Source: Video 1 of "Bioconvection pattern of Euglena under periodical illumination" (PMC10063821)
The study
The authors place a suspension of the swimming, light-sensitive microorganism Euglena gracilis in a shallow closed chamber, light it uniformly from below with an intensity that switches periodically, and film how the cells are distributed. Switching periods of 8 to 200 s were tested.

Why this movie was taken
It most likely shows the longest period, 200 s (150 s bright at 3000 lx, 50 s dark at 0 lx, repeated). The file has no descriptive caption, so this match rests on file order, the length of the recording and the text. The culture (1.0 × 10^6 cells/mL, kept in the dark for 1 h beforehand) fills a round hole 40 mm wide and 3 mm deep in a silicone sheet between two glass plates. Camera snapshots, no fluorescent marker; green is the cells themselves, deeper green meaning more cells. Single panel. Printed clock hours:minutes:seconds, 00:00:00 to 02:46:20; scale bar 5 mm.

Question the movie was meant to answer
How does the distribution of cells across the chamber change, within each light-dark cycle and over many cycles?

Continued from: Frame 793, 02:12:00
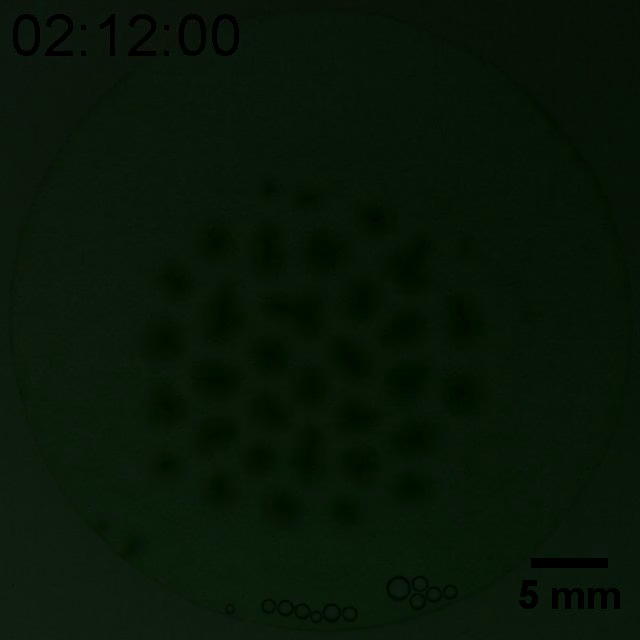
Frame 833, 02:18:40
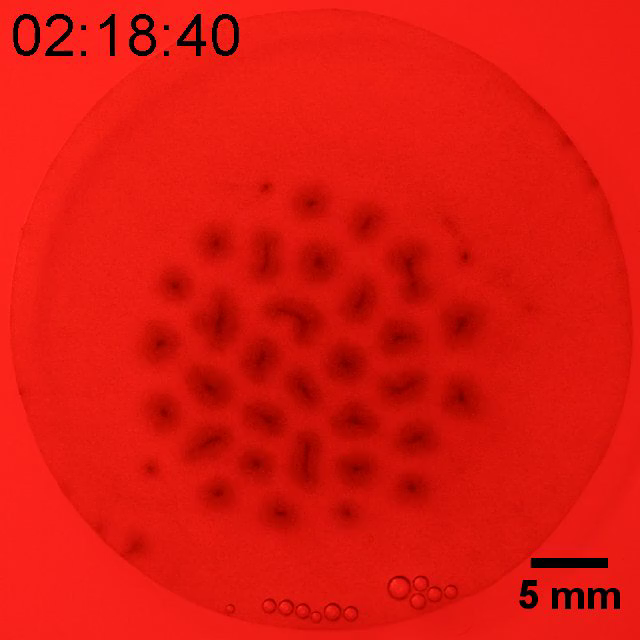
The cells keep the same array, but its margins are changing fastest. One tiny trailing-edge plume that used to vanish between light phases now leaves a small core at 02:16:40 and nearly matches its neighbours by 02:18:40, so it is probably becoming established. The smaller one beside it still appears only late in light. A lateral-edge plume and a leading-edge plume leave no core at 02:13:20 or 02:16:40; the lateral one returns only as a speck about 1 mm farther out and may be next to disappear.

Inside, a trailing-side plume becomes two-lobed, but no division is confirmed.

Red-lit views place these stages within the cycle. Broad plumes at 02:18:40 stand seconds after light goes off. By 02:12:40, about 40 s into darkness, halos had dissolved while the interior cores remained. The compact cores at 02:13:20 and 02:16:40, about 30 s into light, are those remnants already regathering cells. The red imaging light itself should be neutral, since it causes no responses in other *Euglena* work (PMC11588070).

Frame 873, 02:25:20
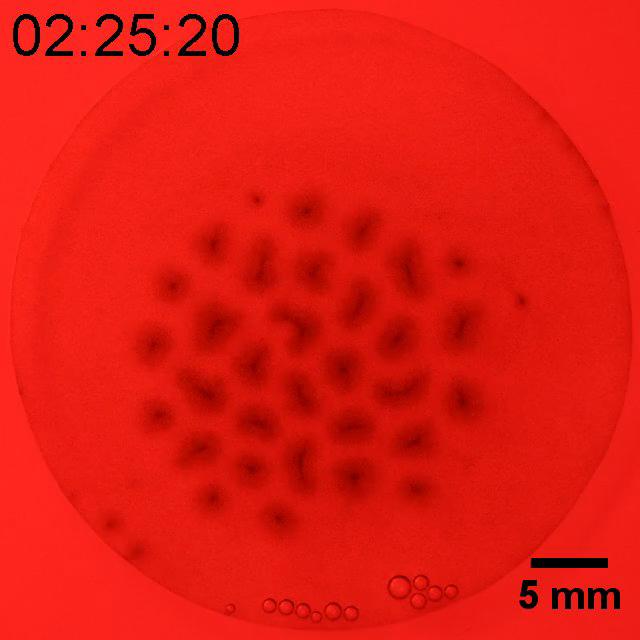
The array has now lost two edge plumes while its interior keeps its sites. The faint leading-edge plume regrows only to a speck by 02:22:00 and is absent at 02:25:20; the lateral-edge speck never returns. Thirty cores remain at 02:23:20. Next to each vacated site, an inner plume has moved outward by roughly 0.6 mm, again consistent with it claiming the lost plume's cells.

The trailing side keeps recruiting. One small plume there still leaves no core between cycles, but returns from a diffuse streak each time and is broader by 02:25:20, so loosely gathered cells may be enough to restart it.

Stretching again fails to divide plumes: the two-lobed trailing-side plume and the curved lower ridge each collapse to one core by 02:23:20, then lengthen again. The red-lit views at 02:22:00 and 02:25:20, one period apart, fall just after light goes off, so their broad plumes reflect gathering during the preceding light. At 02:22:40, later in the same dark phase, halos have dispersed and compact cores remain.

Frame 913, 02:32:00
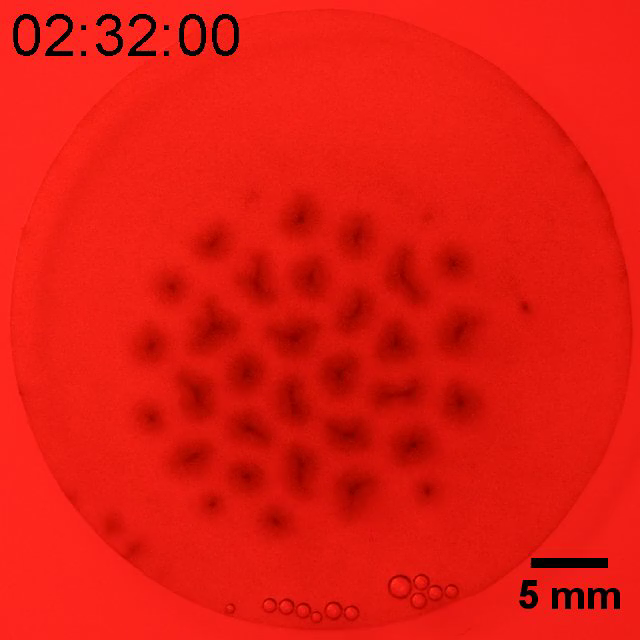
The array is turning over at its edges: the cells have established another plume on the trailing side while two leading-edge plumes lose their hold. The trailing-side recruit that used to restart from a diffuse streak leaves a small distinct core by 02:30:00 and is clearly broader by 02:32:00, so inflow has probably crowded it enough to outlast darkness. The two weak plumes nearest the bubbles leave no clear core at 02:30:00. Both return small; one also lies about 0.7 mm farther out, much as the lateral plume did before it disappeared. Tiny trailing-margin plumes still come and go.

Inside, the curved lower ridge may be nearing division. It leaves a compact core at 02:26:40 but an elongated one at 02:30:00, then stretches into a dumbbell with denser ends. Similar elongation preceded earlier splits, yet not every such ridge divided. The central hooked plume changes to a T shape around a single site. Most interior plumes drift only about 0.3–0.6 mm.

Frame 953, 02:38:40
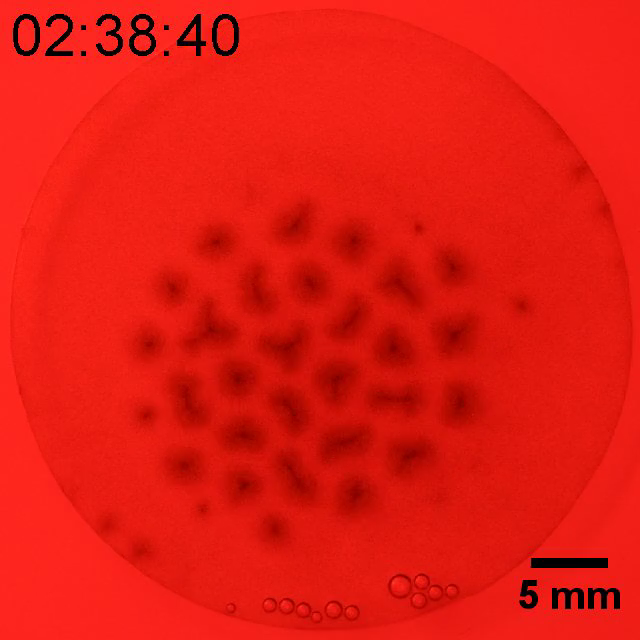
The cells are losing weak plumes from the array's edge while its interior keeps every site: about 28 cores stand at both 02:33:20 and 02:36:40, down from 30 at 02:23:20. Of the two failing plumes nearest the bubbles, one shrinks to a speck by 02:35:20 and is now only a diffuse smudge. The other leaves no core and is smaller and farther out. A small lateral-edge plume also starts coreless in both cycles and rebuilds less fully, so it too is at risk. The inner plumes beside the fading sites have moved outward by 0.7–0.9 mm, probably intercepting the cells that would have restarted them.

The ridge I thought might be dividing has not. It collapses to a single core twice, yet now stretches into a dumbbell about 3 mm long. Inflow probably still reconverges on its middle early in each light phase. The neighbouring plume has lengthened into a ridge as well.

A speck again appears late in light outside the trailing margin, leaving no core between cycles.

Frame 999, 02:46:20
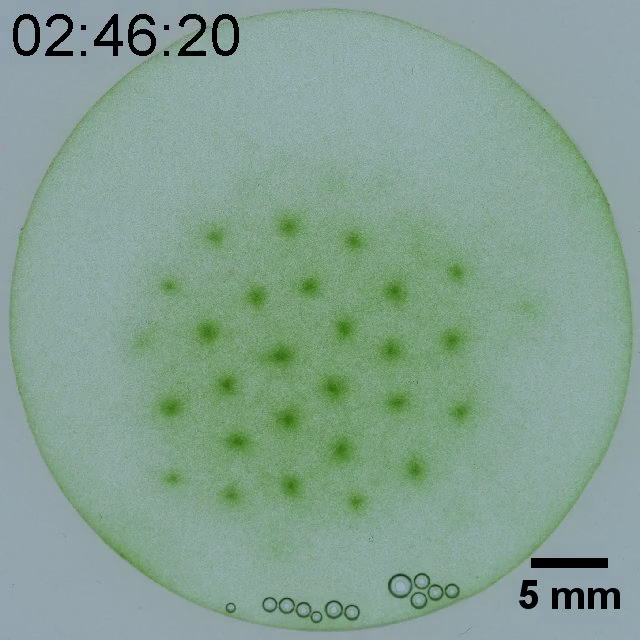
The array ends as a self-renewing core with an eroding edge: cells keep every interior site, but 26 distinct cores remain at 02:46:20, down from 28. The weak lateral-edge plume fails to rebuild by 02:45:00. The last plume nearest the bubbles shrinks, and it and another lateral plume now leave only diffuse cells. Plumes inside two vacated edge sites sit about 1.2 mm farther out, probably claiming their cells.

The 3 mm dumbbell and its neighbouring ridge each collapse to one core by 02:40:00 and again now, so neither divides.

Red-lit views bracket darkness: plumes are broad at its start (02:38:40), and halos have dissolved around surviving cores near its end (02:42:40). The present cores are only some 15 s into light, before most cells have regathered. So light assembles plumes within each cycle, while leftover crowding carries sites across many. A speck outside the lateral edge still recurs without a core.

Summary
*Euglena* cells swim individually, but light and gravity couple them into plumes. Strong light from below probably drives these slightly heavy cells upward until crowded fluid sinks, while sideways light responses help gather them. Depth and flow were not visible. The light state was: red-lit views mark the dark phases.

The nearly uniform population at 00:00:00 made its first faint plumes in darkness (00:02:40) and dense spots in light by 00:04:40. Plume-building in light weakened by 00:18:00–00:22:00, although plumes still multiplied 20–40 s into darkness, then recovered to more than thirty at 00:35:20. Thereafter, cells repeatedly gathered into broad, often bent plumes in light, dispersed their halos in darkness and regathered around surviving cores. The outer zone stayed depleted apart from a thin wall band.

The array nevertheless changed. Plumes drifted steadily by about 0.2–0.3 mm per cycle toward the bubbles and one side wall, many by 8–13 mm from 00:37 onward, while the population's centre moved only about 2.5 mm. Plumes appeared mostly on the upstream margins, with two clear interior divisions (01:33:00, 01:49:40), and were lost mainly at the downstream ones. Twenty-six distinct cores remained at 02:46:20. Leftover crowding probably carried sites between cycles.

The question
The movie answers this well in space. Within a cycle, cells in light gather into compact plumes that broaden and empty the gaps (00:54:00, 00:58:40). In darkness halos disperse while cores survive (02:38:40, 02:42:40). Over many cycles, an even population (00:00:00) becomes a central array that keeps most sites from one cycle to the next (01:03:00, 01:36:20, 02:46:20) while drifting, dividing and losing edge plumes. The first 40 minutes show that this requires formation, weakening and recovery. The link to light is close in time, but this movie has no constant-light comparison or depth view, so it does not show which light response is responsible.

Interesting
1. Plumes regrow at remembered yet drifting sites (00:49:40–01:03:00), and cores are visible late in darkness. Remaining cells probably seed them, since fixed chamber defects would not move. Confidence: high for persistence, moderate for mechanism. Test: lengthen darkness or gently mix cells during it, and see whether sites are lost.

2. Plume-building in light fails temporarily around 00:18:00–00:22:00, then returns by 00:35:20; meanwhile darkness briefly releases plumes (00:16:00, 00:22:40, 00:29:20). Strong light may hold back overturning in a still-crowded layer, cells may adapt to light, or they must first regain sufficient central crowding. Confidence: high that it happened here, low on cause. Test: repeat with different dark-adaptation times and densities, tracking single-cell swimming and depth distribution; compare PAC-deficient cells.

3. The array works like a conveyor: plumes arise upstream, drift across and fade downstream, where inner plumes speed up toward vacated sites (01:49:40, 02:46:20). Two divisions fill gaps, though many stretched plumes do not divide. Competition for cells may regulate spacing, while weak circulation or tilt may drive the drift. Confidence: high for drift and turnover, moderate for competition. Test: rotate or level the chamber, and disperse one plume locally while measuring neighbouring flow and recruitment.

